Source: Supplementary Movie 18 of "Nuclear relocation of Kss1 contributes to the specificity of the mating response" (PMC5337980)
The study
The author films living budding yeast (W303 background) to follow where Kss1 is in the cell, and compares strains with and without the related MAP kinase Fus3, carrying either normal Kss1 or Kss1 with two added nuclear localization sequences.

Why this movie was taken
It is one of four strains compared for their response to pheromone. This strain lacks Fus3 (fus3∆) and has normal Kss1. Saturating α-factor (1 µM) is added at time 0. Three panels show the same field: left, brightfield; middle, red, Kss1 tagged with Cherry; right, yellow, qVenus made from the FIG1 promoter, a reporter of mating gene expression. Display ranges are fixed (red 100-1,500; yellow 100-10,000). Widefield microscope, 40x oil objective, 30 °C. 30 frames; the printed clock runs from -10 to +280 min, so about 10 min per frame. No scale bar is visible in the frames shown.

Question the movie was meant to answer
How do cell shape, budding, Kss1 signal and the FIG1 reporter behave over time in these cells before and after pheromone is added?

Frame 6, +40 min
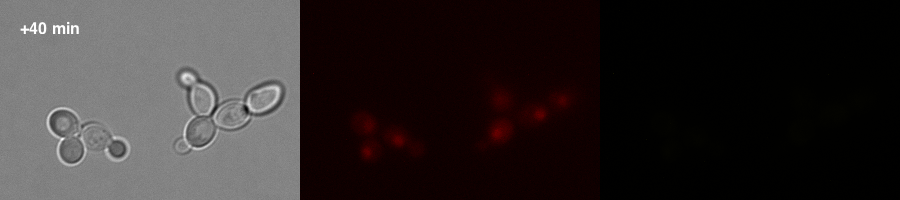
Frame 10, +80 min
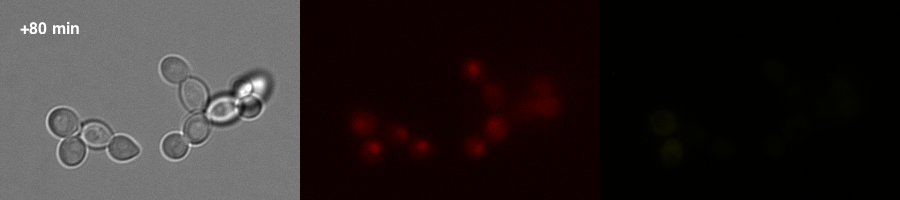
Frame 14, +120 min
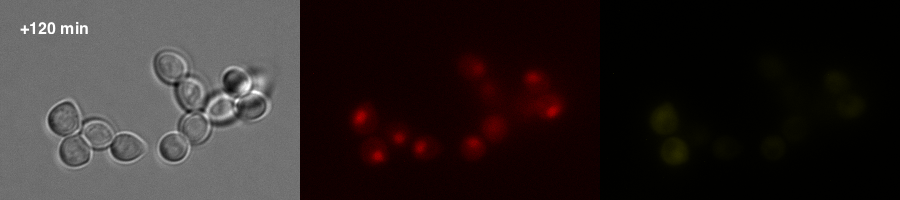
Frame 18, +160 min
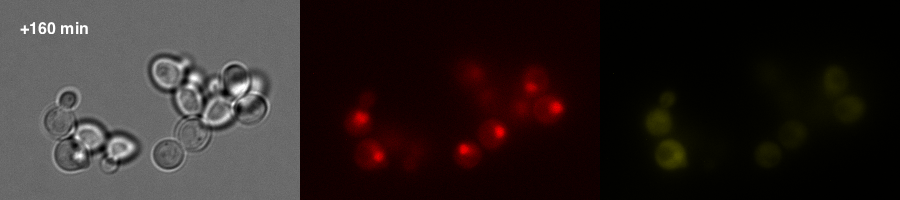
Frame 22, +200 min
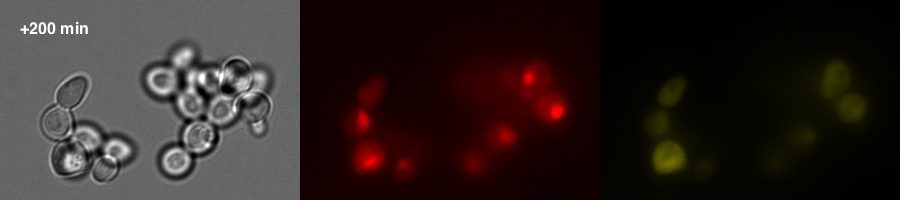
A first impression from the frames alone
The daughter repeatedly keeps a sharper nuclear Kss1-Cherry spot than its mother after division. Seen: after several divisions the spot persists or brightens in the daughter, while the mother's becomes weak or diffuse. This occurs in the first cell at about +40 to +80 min, the upper group cell at about +80 to +100, the lower group cell at about +90 to +130, the first cell again from +230, and the former bud around +260 to +280. Exceptions: the pair's second cell keeps a weaker but clear spot, and the lower overlapping cell keeps a very bright one. Known: budding yeast daughters differ from mothers in G1 regulation and gene expression. Inference: Kss1 nuclear retention, or the number of binding partners per nucleus, may be reset unequally at division. A recurring bias is harder to dismiss than one fading spot, but mothers and daughters often lie at different depths, so focus is a serious alternative.

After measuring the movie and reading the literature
Daughters' sharper Kss1 spot: probably mostly focus
In 3 of 6 mother-daughter yeast pairs in this movie the daughter clearly shows a sharper nuclear spot of the kinase Kss1 for about an hour, but the mothers' spots mostly fade when they are slightly out of focus, and a nuclear marker in sister images can show the same bias, so unequal Kss1 retention is not shown.

In fus3∆ yeast exposed to pheromone, the reader saw new daughters keep a sharper nuclear Kss1 spot than their mothers and proposed that Kss1 retention is reset unequally at division. The decisive test, nuclear Kss1 against a neutral nuclear marker through the depth of the same cells, cannot be run: this movie has one plane and no histone panel.

The pattern is present in 3 of 6 measured pairs. The daughter's spot contrast exceeds the mother's 1.2-1.5 fold in the first pair (+40 to +80 min), 1.3-2.0 fold in the upper pair (+80 to +150) and 1.3-1.5 fold in the lower pair (+80 to +140). One further pair leans weakly, one is spoiled by display clipping, and one leads only in the last frame. In 2 of the 3 clear cases the mother catches up without dividing; in the lower pair a difference later returns.

Focus is the likeliest main cause. Following the four mothers alone, contrast is below 2 in 26 of 29 post-division frames when the cell centre is bright in brightfield, a sign of defocus, and 2 or more in 21 of 24 otherwise (tallied from a check, cutoffs chosen afterwards). The lower mother's recovery coincides with her refocusing. Sister images show that focus can create this bias. In Movie 4, same fus3∆ background with a histone tag, one of four pairs goes from equal Kss1 contrast to 1.4 in the mother and 2.3 in the daughter while the mother's histone spot halves and her total histone light falls only about 16%. A fresh division with both nuclei sharp ends at parity, and a defocused bud reverses the bias. A constitutively nuclear Kss1 does the same in Movie 19, and Supplementary Figure 5 shows sharp nuclear overlay in three buds or daughters beside blurred attached cells.

Several results go against this. The first mother's recovery does not follow her focus index, and her spot did not widen. The upper pair's bias starts while the mother is only slightly bright. At similar index, daughters keep contrast in 3 of 5 frames and mothers in 3 of 29. Movie 4 covers only about 15 minutes around pheromone addition. Pheromone-driven export followed by re-accumulation, reported by the paper, may contribute: the first mother was fading before her nucleus divided.

Seen: transient sharper daughter spots, and the same bias in nuclear markers elsewhere. Untested: the cause in this movie. The paper makes no lineage comparison. The nearest true daughter-nucleus asymmetry opened is Ace2. Unequal resetting of Kss1 is not supported, though about a 15% chance remains.

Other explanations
1. Daughter-biased Kss1 retention after mitosis, the reader's idea (about 15%). For: 3 of 6 pairs clear, 2 more leaning; the against-list above. Against: 2 of 3 clear biases reach parity without division; Movie 4 pair A, the one histone-controlled fresh division with both nuclei sharp, gives daughter/mother 2.11/1.93 and 2.27/2.18 at f12-f13 (histone matched) and 2.01/2.08 at f18. At f14-f15 it is 2.47-2.54 against 2.10-2.20, when the daughter's histone is also brighter.
2. Pheromone-driven export and later re-accumulation as the main cause (about 15%). The first mother falls from 2.84 to 1.93 between -10 and +20 min, before nuclear division, and recovers as total red rises, in keeping with Fig. 2b. It does not explain why the partner differs.
3. Remainder, about 5%: geometry (smaller cells have less out-of-focus cytoplasm and a nucleus confined nearer mid-plane), which could explain daughters holding contrast at the same index. Untested.
4. Clipping and haze after about f19: certain, and limits the late pair only.
5. Unequal Kss1 content: summed red is similar in the first pair at f6-f10 (12-16k, 12-17k), other pairs not compared.

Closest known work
Nearest: PMC5337980, the source paper (opened). Kss1 leaves the nucleus on pheromone, slower and less in fus3∆; same strains. It makes no mother-daughter comparison. What is left as new is only an unproved, transient daughter bias.
PMC7648576 (opened, passages): Ace2 localizes to the daughter nucleus. A true daughter-nucleus asymmetry, but another protein; no Kss1 in the passages read.
PMC2219999 (opened, passages): nuclear Fus3 depends on phosphorylation and Dig1/Dig2 and falls on re-entry into the cycle. Sister kinase, no lineage asymmetry in the passages read.
PMC2756959 (not opened, abstract opening only): daughter-specific Ace2/Ash1 alter G1 control.
Seven searches showed no report of daughter-biased Kss1.

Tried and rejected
- Half-maximum spot area as a blur measure: 50-80 px in both cells of the first pair at f6-f10, so no blur was detected there; this does not support focus.
- Brightfield spread as focus index: weaker than centre brightness (rho -0.35 against -0.71).
- Former bud D1 excluded from the focus tally because it overlaps another cell; its contrast stays 1.8-2.3 at f21-f24 despite a disturbed brightfield.
- Movie 19 f13 goes against the pattern (mother 32, daughter 24), possibly a misplaced circle.
- Histone peak against Kss1 contrast before or at pheromone addition: rho 0.64, 0.92, 0.52 in Movies 4, 7, 1, with repeated nuclei.
- Movie 16: one division, too few.
- A first histone script crashed and was rewritten.

